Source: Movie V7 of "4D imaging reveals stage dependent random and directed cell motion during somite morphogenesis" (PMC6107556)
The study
The authors dissect explants containing somites and their flanking tissues from HH14/15 transgenic chick embryos in which all cells carry a membrane-bound GFP, embed them in agarose and medium at 37 °C, and film single somites by two-photon microscopy to measure cell size, division and movement at early, mid and late somite stages.

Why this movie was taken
It is the mid-stage example (stages SIV-SVI, dissociated ventrally, dorsomedial lip forming) in a set of three tracked somites, one per stage. Single panel: a slice through the dermomyotome region, denoised, inverted and filtered for tracking, so membranes are dark and cell interiors bright. Coloured lines are automatic tracks of individual cells; the colour bar runs from blue (early) to red (late). Stacks were taken every 20 min; no clock is printed. The scale bar is unlabelled, probably 20 µm as in the matching figure. Rostral and medial sides are not marked in the frames.

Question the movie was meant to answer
How do individual cells in the dermomyotome of a mid-stage somite move over time, in what directions and how far?

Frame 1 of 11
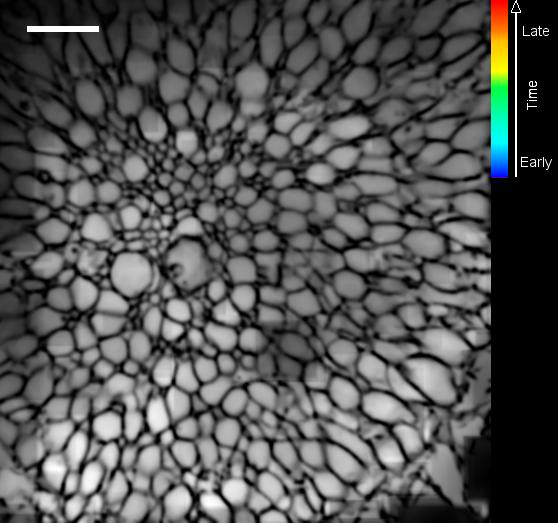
The dermomyotome is the epithelial sheet that remains dorsally after the ventral somite loosens into sclerotome; it supplies muscle and dermis progenitors. Its cells form a pseudostratified epithelium, with basal ends outward and apical ends toward the former somite cavity. In such epithelia nuclei move apically before mitosis (PMC7342018), so a cell body can shift within the sheet without migrating out of it. From the lips of the sheet, myogenic cells are known to delaminate and move beneath it to found the myotome (PMC8047199). Tracking will test whether cells move together or individually, in which directions and how far.

At the start the tissue is tightly packed and still epithelial, with membrane-GFP outlining nearly every cell. This plane lies about 60 µm deep in the somite. Peripheral cells are elongated and converge on a central patch of tiny profiles; the starting stack of the same somite shows the apical surface and cavity about 15–20 µm deeper, so the patch is made of narrow apical processes. A large round cell beside this patch, about 13 µm across if the bar is 20 µm, may be rounded for mitosis. Its neighbour, with membrane inside, is a closed cell above the cavity and could be dying or entering mitosis. Packing loosens at one corner, at the somite border. No tracks are drawn yet, so movement remains unknown.

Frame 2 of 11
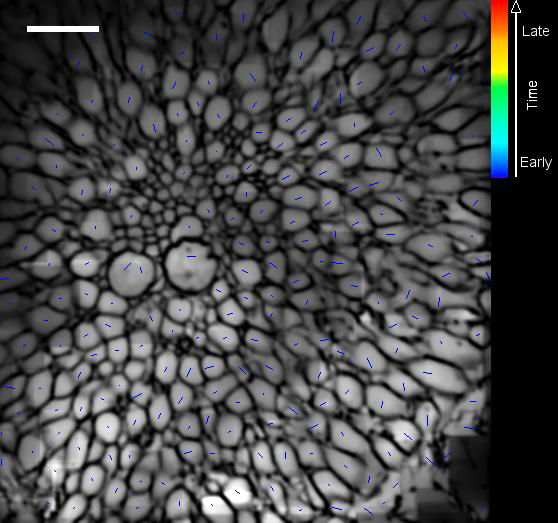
The dermomyotome cells make small steps while the sheet keeps its shape. Most first track segments are about 1–3 µm, if the bar is 20 µm. Headings look mixed between single cells, but regions differ: on the upper and outer flanks cells shift outward together by about 1.3–1.5 µm on average, while the lower flank and the side nearest the centre hardly move as groups. Adjacent outward segments lie along the cells' long axes, as expected if cell bodies slide along the apicobasal axis, yet neighbours moving together point rather to a local deformation or a slightly changed plane of section. The remaining scatter could be individual nuclear movement or centre-finding error.

The radial packing and the central patch of narrow profiles persist. The neighbour of the large round cell has become a smooth disc about 15 µm across, most of its internal membrane gone. That weakens the dying-cell reading and favours mitotic rounding. The first round cell now carries two tracks but shows no furrow, so division is not established.

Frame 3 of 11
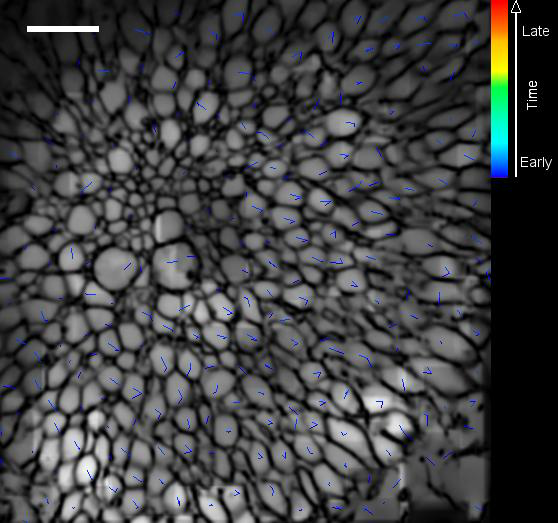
The dermomyotome cells now shift largely together, carrying their neighbours with them. Both large round cells and the cells around the central patch move about 4–5 µm in nearly the same direction, if the bar is 20 µm; the outer flank follows by about 2–3 µm, and cells toward the loosened corner move about 1 µm. Neighbours mostly keep their arrangement, so this is not cells crawling past one another. The direction is not inward: cells on one side of the centre move toward it and those on the other side move away. Sideways explant drift or settling in the agarose probably contributes, while the uneven displacement suggests that the epithelium also deforms or tilts slightly. Many outer tracks bend into a V because this shift reverses their earlier outward step. Several fast-moving cells carry no continuous track, so the lines probably understate their movement.

The first round cell has moved away from its old tracks and remains undivided, so those two tracks were not daughters. Its neighbour is now less circular, with a notch at its rim but no furrow, leaving its identity open. The small wedge-shaped cell just above it has enlarged to about 10 µm.

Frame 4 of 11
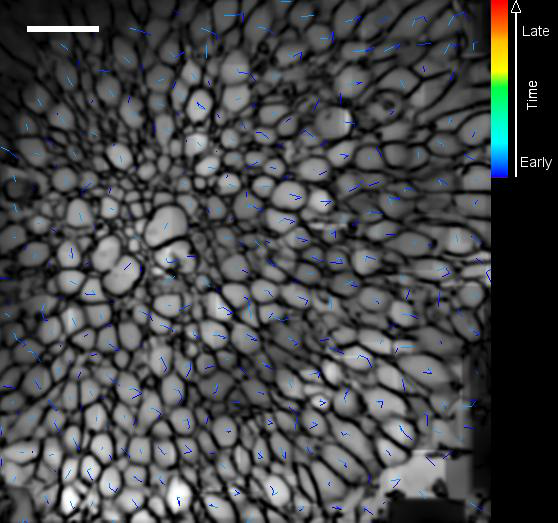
The dermomyotome is adding cells inside the sheet: the smooth round cell beside the central patch has divided. In its place lie two cells, each roughly 8 by 10 µm if the bar is 20 µm, pressed along a fresh shared membrane. This shows that its earlier rounding, over at least 40 min, was mitotic. Both daughters lie in this plane next to the narrow apical profiles, so the spindle was probably close to the plane of the sheet, which would leave both in the epithelium.

The notched neighbour is now a smaller, crumpled profile with bright internal fragments, while the cell above it has swollen to about 12 µm. These two are not sisters from a fresh division: the upper cell already had its own membrane as a small wedge at the start and has widened in every frame. It is probably rounding up, as the crumpled cell dies or leaves the plane.

The common shift has eased: many cells moved about 2 µm or less, and those near the lower edge hardly at all. Outer cells near the loosened corner moved inward a few micrometres, possibly by relaxation or drift. The blank, blocky corner is partly a processing effect and does not show that a gap opened.

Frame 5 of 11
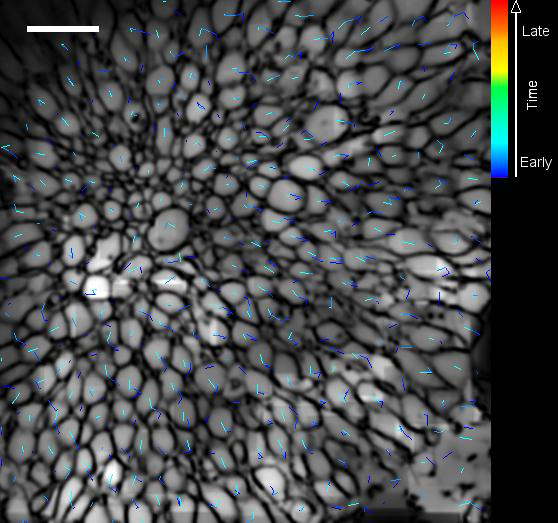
The dermomyotome cells now shift inward, toward the central patch of narrow profiles, on every flank. The mean step is about 1–1.6 µm and many cells move 1–3 µm (if the bar is 20 µm), with those along the lower edge rising about 2 µm. Many new track segments lie along the radial long axes of the cells. Sideways drift cannot produce opposing directions, but a change in depth can: the cells slope down toward the cavity, so in the starting stack a cut only 4 µm deeper displaces profiles inward by about 1 µm on all flanks. At this same step, slices 80 and 100 µm deep in this somite also begin to cut material that lay a few micrometres deeper. The tissue has therefore probably moved through the imaging plane, by axial drift, tilting or true dorsal doming; active inward movement within the sheet need not be invoked.

The swollen cell beside the patch is now a smooth disc about 13 µm across, probably rounded for mitosis, and the crumpled profile below it is no longer recognisable. The recent daughters have lost their smooth outlines, as expected if they are squeezing back into the epithelium, although patchy processing blurs them. A second round cell, also about 13 µm, stands farther out without dividing.

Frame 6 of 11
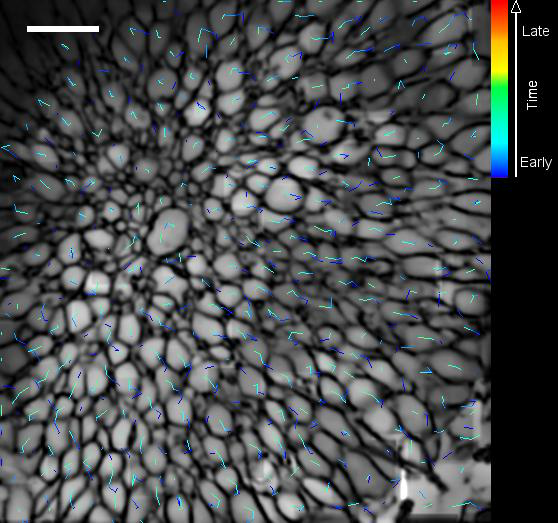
The inward shift of the dermomyotome continues, at about half its previous pace and unevenly. The lower, upper and outer flanks move inward by about 0.7–1 µm on average (if the bar is 20 µm), with single cells on the lower flank stepping up to 3 µm, while the nearest flank hardly moves. Persistence over two intervals makes centre-finding error a poor explanation. Profiles on part of the lower flank now resemble cross-sections that lay up to about 10 µm deeper at the start, whereas those near the centre still match the starting depth, so the tissue is probably tilting or bending relative to the plane. Most recognisable neighbours stay together, and tracks are still mostly shorter than a cell length, so cells are displaced within the epithelium without visibly migrating through it.

The disc beside the narrow central profiles is slightly larger and more oval, about 15 by 12 µm, with no furrow. It has been widening gradually for over an hour, so this is continued rounding or swelling, or a wider part of the cell entering the plane; the stretch of anaphase would be over within minutes. The other large round cells farther out also remain undivided.

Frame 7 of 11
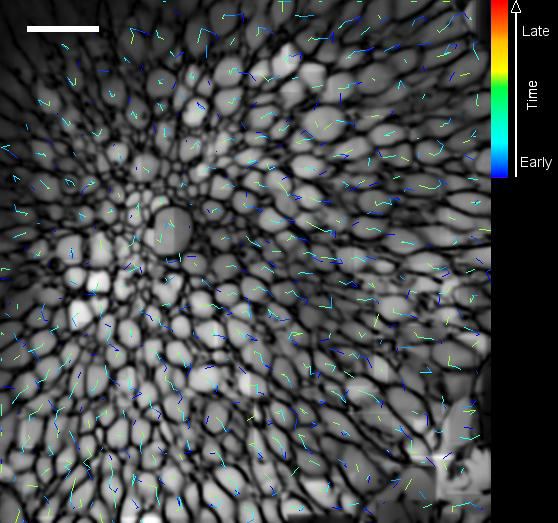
The dermomyotome has paused its inward movement: on every flank the mean inward step is below about 0.4 µm, and many recognisable cells moved 1 µm or less (if the bar is 20 µm). Cells near the loosened border still stepped about 1–2.5 µm, several of them upward or inward, and many of their tracks turned sharply. The earlier inward shift therefore looks like an episode that has eased, not a steady flow toward the centre. Local relaxation at the border, nuclear repositioning or a changing slice plane could explain the remaining steps.

The disc beside the central patch is still undivided and slightly larger, about 14 by 16 µm. It has now been large and round for about an hour, if these frames are 20 min apart, which would be a prolonged mitosis or a swollen cell; the somite cavity lies deeper and holds loose cells, so a smooth cavity profile here is less likely. Farther out, two smaller, adjoining profiles now occupy the place of an 11 µm round cell, so it probably divided, although no furrow was caught and it could instead have left the plane. A second large cell on the upper outer flank, about 13 µm across, also stays round.

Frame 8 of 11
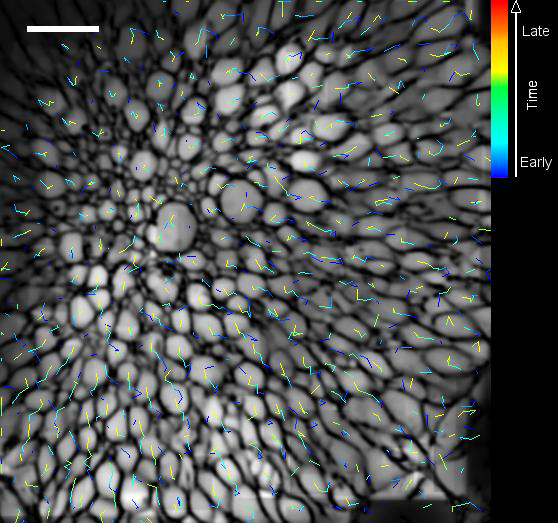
Inward movement has restarted in the dermomyotome, but mainly on the lower flank. Cells there shift about 2 µm on average toward the narrow central profiles (up to 2.5 µm, if the bar is 20 µm), the outer flank only about 0.4 µm, and the upper flank not at all. A rigid sideways drift or an even change of depth would not give this gradient. Many lower-flank profiles resemble cross-sections that lay some 5–10 µm deeper at the start, so that side is probably tilting or bending through the plane; local compaction of the sheet remains possible. Lower-flank neighbours mostly keep their order and their new segments run nearly parallel, which suggests they are carried together and argues against independent crawling or nuclear shuttling.

Beside the centre, a cell about 8 µm wide is replaced by a smooth round profile about 13 µm across, and another just outward also enlarges; both are probably rounding for mitosis, unless wider parts have entered the slice. The large round cell on the upper outer flank, in contrast, has shrunk to an oval without a visible furrow. The older disc remains undivided at nearly 15 µm, leaving a stalled mitosis or a swollen cell possible.

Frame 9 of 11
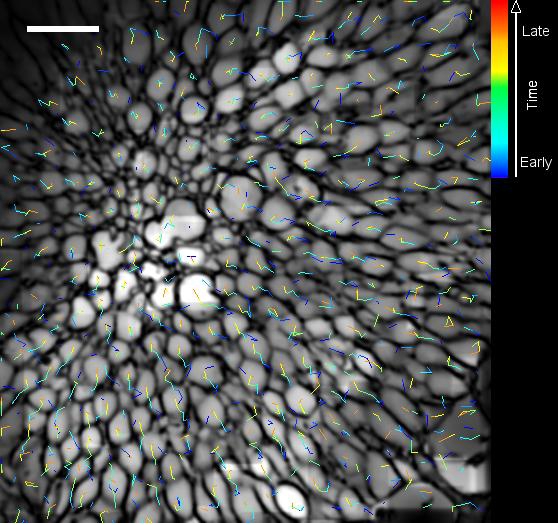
The dermomyotome is holding position again while cell shape changes cluster around its narrow central profiles. Many recognisable cells moved about 1 µm or less, if the bar is 20 µm, and the mean inward step on the lower, upper and outer flanks is 0.3 µm or less, so the inward shift is intermittent and gives little sign of steady migration.

The long-lived disc is now a two-lobed profile with a cleft on one side. A delayed, unequal division or the collapse of a swollen cell could produce this, but processing has brightened this patch and may have erased a membrane between the disc and the small cell beside it. Just below, a cell about 9 µm across has swollen to roughly 13 µm, probably rounding for mitosis; its notch is not a convincing furrow. Its track's latest jump may therefore partly reflect a centre moved by swelling.

The newer disc remains round and undivided. The cell just outward of it has shrunk around an internal membrane fold without a visible furrow, which weakens its mitotic reading, and the former large round cell on the upper outer flank can no longer be recognised among narrow profiles.

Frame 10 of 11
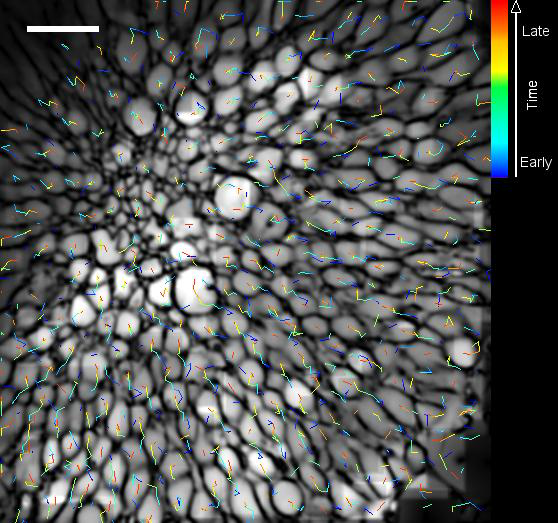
The dermomyotome still shows only small displacements, while more cells round up and others lose their round shape. Cells on the lower flank move inward by about 1 µm on average and some by up to 2 µm, the outer flank a little less and the upper flank hardly at all (if the bar is 20 µm), and they keep their neighbours. This repeats the earlier lower-flank bias at a slower pace.

Two cells on the upper side of the narrow central profiles have widened from about 9 to 10–11 µm and are probably entering mitosis, although a shifting plane could cut them wider. A wedge-shaped cell at the loosened border now appears as a disc about 8 µm across, but its bright outline follows a blocky contrast patch, so its rounding is uncertain. The newer disc and the swollen notched cell remain undivided, the former for about 40 min.

The two-lobed profile has shrunk into a narrower body among small profiles. That fits a swollen cell collapsing or leaving the plane; delayed division remains possible, but no clear daughter pair is visible.

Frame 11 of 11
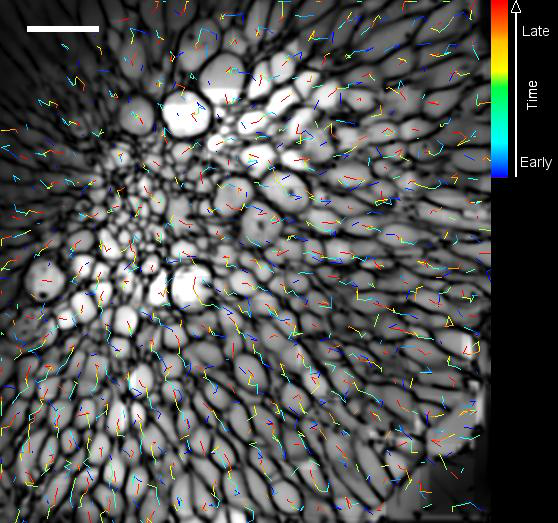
The dermomyotome ends with another small inward shift, this time on all flanks: about 1.2–1.6 µm on average on the upper and outer sides and 0.7 µm on the lower side (if the bar is 20 µm), where several cells stay within about 1 µm. Inward steps from every side again resemble a slightly deeper cut through sloping cells, though contraction or doming would look the same.

Rounded cells have become more common. Of the two widened cells on the upper side, one has reached about 15 µm and the other about 12 µm; a third beside them has grown from about 11 to 15 µm, and other broad profiles stand around the centre. This supports mitotic rounding, although wider parts entering the slice or swelling in culture could contribute. Dark internal spots in some broad profiles suggest internalised membrane, not furrows. The newer disc has shrunk slightly, to about 12 µm, without dividing.

By the end, most visible track pieces span less than a cell length, but many are short fragments that do not cover the whole recording. Many lower- and outer-flank paths run roughly radially, with reversals and pauses, while neighbours largely stay together. Cells were probably repositioned with an epithelium that deformed or moved through the plane; no long-range migration is visible.

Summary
The mid-stage dermomyotome is a packed epithelium of membrane-GFP-outlined cells, cut here about 60 µm deep and arranged radially around narrow apical processes; the somite cavity lies about 15–20 µm deeper. Times assume one 20-min stack per frame and distances a 20 µm bar (scale bars within this data set disagree by about 10%). Cells first stepped 1–3 µm, outward on the upper and outer flanks (0–20 min), then many shifted together by up to 4–5 µm (40 min), perhaps partly through explant drift. By 60 min a rounded cell beside the centre had divided, leaving both daughters in this plane. At 80–100 min cells moved inward on nearly all flanks. Movement stopped at 120 min, resumed on the lower flank at 140 min, paused at 160 min, returned weakly on the lower flank at 180 min and on all flanks at 200 min. Neighbours largely stayed together. Much of the inward movement is probably tissue passing through the plane: a cut 4 µm deeper in the starting stack gives the same inward pattern, and slices 80 and 100 µm deep in this somite drift toward deeper material from 80 min on. Axial drift, tilting and true doming cannot be separated here. Several cells rounded late, but no further division was caught clearly in this slice.

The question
The movie answers partly. Individual cells move in small, intermittent steps, usually 1–3 µm and up to about 4–5 µm. Most visible track pieces end shorter than a cell length, many with reversals (frame 11; half span less than 2 µm, the longest about 10 µm), but only about a quarter contain both early and late segments. Headings are outward on two flanks in frame 2, shared in frame 3 and inward in frames 5, 6, 8, 10 and 11. Frames 7 and 9 show pauses. No long-range migration or streaming past neighbours is visible. Directions relative to the rostral or medial side cannot be given because neither is marked. Fragmented tracks, drift and a single plane leave true distances uncertain, and movement under the dermomyotome into the myotome would be missed.

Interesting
1. Rounded cells repeatedly appear near the narrow apical centre and are commonest at the end, but only one division is clear (frame 4). One cell widened steadily from about 8 to 15 µm between frames 1 and 8 and stayed undivided for about 80 min after reaching 12 µm; others stayed round for 40–60 min. At 100 µm depth, one large rounded cell beside the cavity is replaced by two pressed together. Slow mitosis or swelling, possibly from culture or light exposure, could explain the persistence. Confidence is low. A chromatin reporter, 2–3 min intervals and lower light doses would distinguish these.

2. Inward movement comes in episodes from different flanks. Confidence that it is uneven is moderate, and that movement through the plane contributes is moderate; confidence in pulsed contraction is low. Tracking in 3D against fixed landmarks, imaging active myosin and inhibiting ROCK would test it.

3. Lower- and outer-flank cells become more elongated along the radial axis by frame 11. In the starting stack cells also look more elongated with depth, so a deeper or more oblique cut is a sufficient explanation; stretching or crowding remains possible. Confidence is moderate for the change in profiles, low for stretching. Segmenting whole cells in 3D would separate these, and laser cuts could measure tension.

